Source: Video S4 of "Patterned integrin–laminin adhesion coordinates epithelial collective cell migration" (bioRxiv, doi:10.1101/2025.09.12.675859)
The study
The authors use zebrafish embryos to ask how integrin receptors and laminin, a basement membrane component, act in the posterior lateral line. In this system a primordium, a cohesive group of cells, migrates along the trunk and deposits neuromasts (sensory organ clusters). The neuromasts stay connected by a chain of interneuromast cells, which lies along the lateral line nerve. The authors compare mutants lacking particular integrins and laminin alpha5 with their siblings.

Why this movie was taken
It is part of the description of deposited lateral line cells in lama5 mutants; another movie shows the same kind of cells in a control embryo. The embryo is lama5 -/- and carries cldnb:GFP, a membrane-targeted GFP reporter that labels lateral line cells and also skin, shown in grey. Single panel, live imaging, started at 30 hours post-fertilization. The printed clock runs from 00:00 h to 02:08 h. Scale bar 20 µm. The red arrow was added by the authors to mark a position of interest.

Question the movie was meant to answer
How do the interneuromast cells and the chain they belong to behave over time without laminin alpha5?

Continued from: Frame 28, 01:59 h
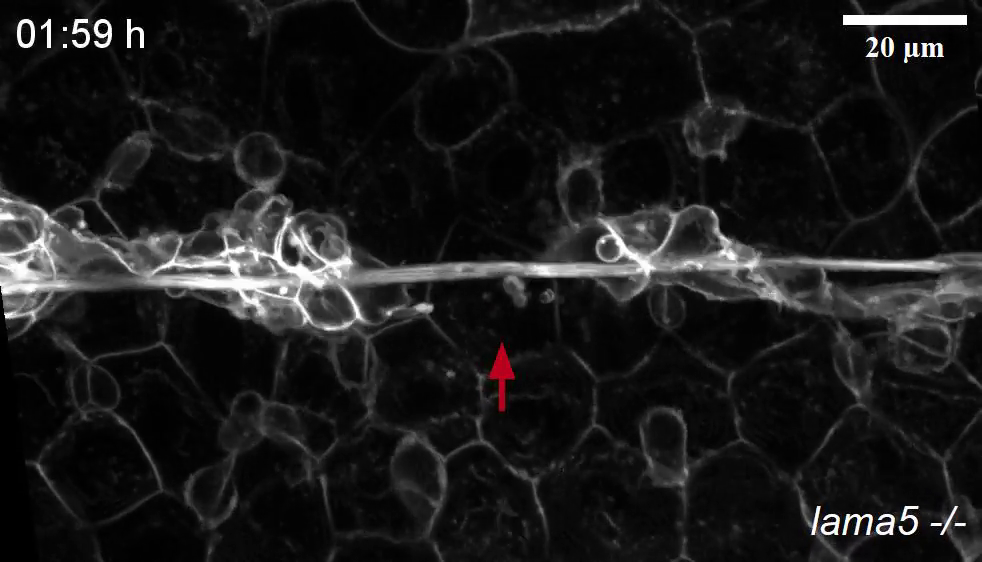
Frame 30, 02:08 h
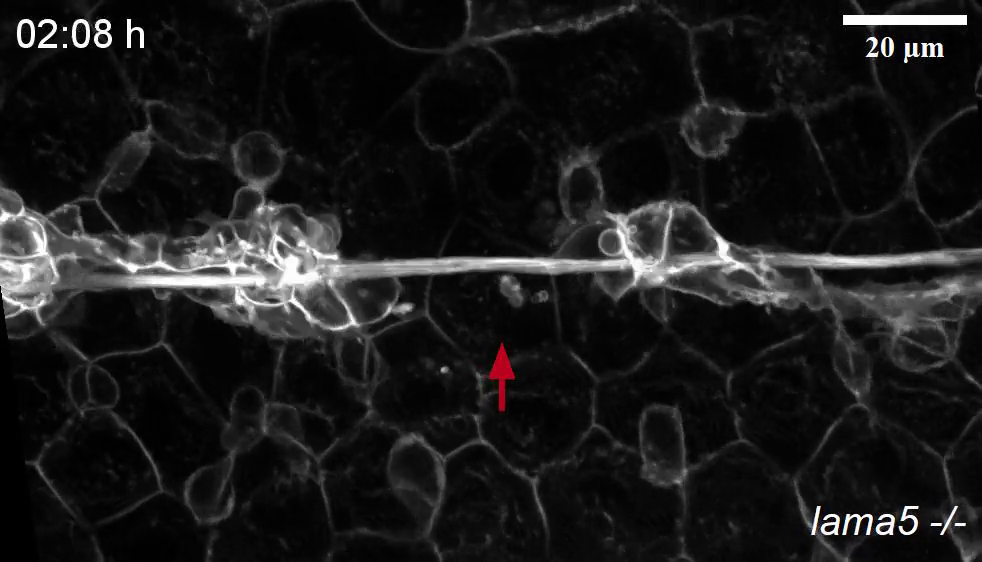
The chain ends the movie still broken at the original gap: the cell that bridged it is gone, and the cells on both sides round up and pack together instead of crossing. In the left cluster, the ragged, dim cell facing the gap takes on a smooth, curved front by 02:04. By 02:08 its process has shortened and the long-stationary tip has drawn back about 3 µm. That tip's hold was therefore temporary, probably overcome by cortical tension. Behind it, the membrane focus beside the nerve brightens and a rounded lobe bulges on the opposite flank, consistent with contraction or folding.

In the right cluster, neighbouring cells form a taller, smooth dome with a straight shared border, so they still adhere to each other. A dim, domed front lies along the nerve on the gap side and encloses the persistent ring, further favouring an internal vesicle or engulfed body; this front does not advance. About 23 µm still separates it from the left process. Beyond, the sheet remains connected but the nerve moves away again, so the nerve contact regained by 01:59 did not last. A few compact membrane remnants stay in the gap; the nerve and skin remain continuous. Weak substrate grip could explain both the loss of the bridge and the failure to refill it, but neither is measured here.

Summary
Interneuromast cells must stay spread along the lateral line nerve and joined to one another to form a continuous chain. Without laminin alpha5, they remodel constantly and lose one weak stretch. At 00:00 a thin strand bridges two clusters of piled-up cells. It is a drawn-out process of a flattened cell astride the nerve, dims at 00:08 without parting, and spans about 18-20 µm to 00:35. The bridging cell turns granular at 00:22, blebs from 00:31 and breaks into scattered rings and flakes between 00:44 and 01:10. The strand fades with it and is interrupted from 00:48, with slack remnants rather than recoil. The left cluster sends a ragged front into the gap by 00:57, but the advance stalls by 01:10 and has been withdrawn by 02:08.

The cells are not generally immobile or non-adhesive. Links farther along the chain narrow at 01:24-01:33 without breaking, then broaden again at 01:46 and 01:59, and neighbours keep shared borders. By 02:08 the cells on both sides are compact and smooth, about 23 µm apart from process tip to opposite front, with only membrane remnants between. The nerve and skin remain continuous, so the break is specific to the chain.

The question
In this lama5 mutant, interneuromast cells cluster, round up, bleb and extend protrusions that do not last. The gap forms when the single cell bridging it comes apart, and neighbours do not refill it within 02:08 h. The movie shows this clearly: the bridge at 00:17, the blebbing cell at 00:35, its fragments at 01:10 and the open gap at 02:08. In the companion sibling movie the cells also change shape, but stay flattened in a narrow, unbroken band on the nerve, whereas a second lama5 mutant movie also shows broad, protrusive cells straying from it. That comparison ties the behaviour to the mutation better than this embryo alone, but few embryos cannot establish frequency. Poor substrate grip is a good explanation; neither adhesion, tension nor death was measured.

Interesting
1. The bridging cell blebs and fragments before the link disappears. The gap may form by death of a thinly stretched cell, perhaps through lost matrix attachment, rather than by pulling apart. Confidence is high for the fragmentation, moderate for death, low for the cause. Live caspase and nuclear reporters in mutants and siblings, with caspase inhibition, would test whether death is needed for gaps.

2. Flanking links broaden again while the original gap stays open. Contact with nearby neighbours may support spreading when matrix grip is poor. Confidence is moderate for the contrast, low for the cause. Laser-cut gaps of different widths in mutants and siblings would test whether distance limits repair.

3. A ring 4-5 µm wide persists from 01:50 to 02:08 inside the outline of the cell facing the gap, where a ring-shaped body was first seen at 01:15, soon after the bridging cell fragmented. It could be engulfed debris, since zebrafish epidermal cells take up apoptotic bodies (PMC6400930), or a vesicle of the cell's own. Confidence is high that it persists, low on identity. Volumetric imaging with cytoplasmic, phagosome and macrophage markers would distinguish these.

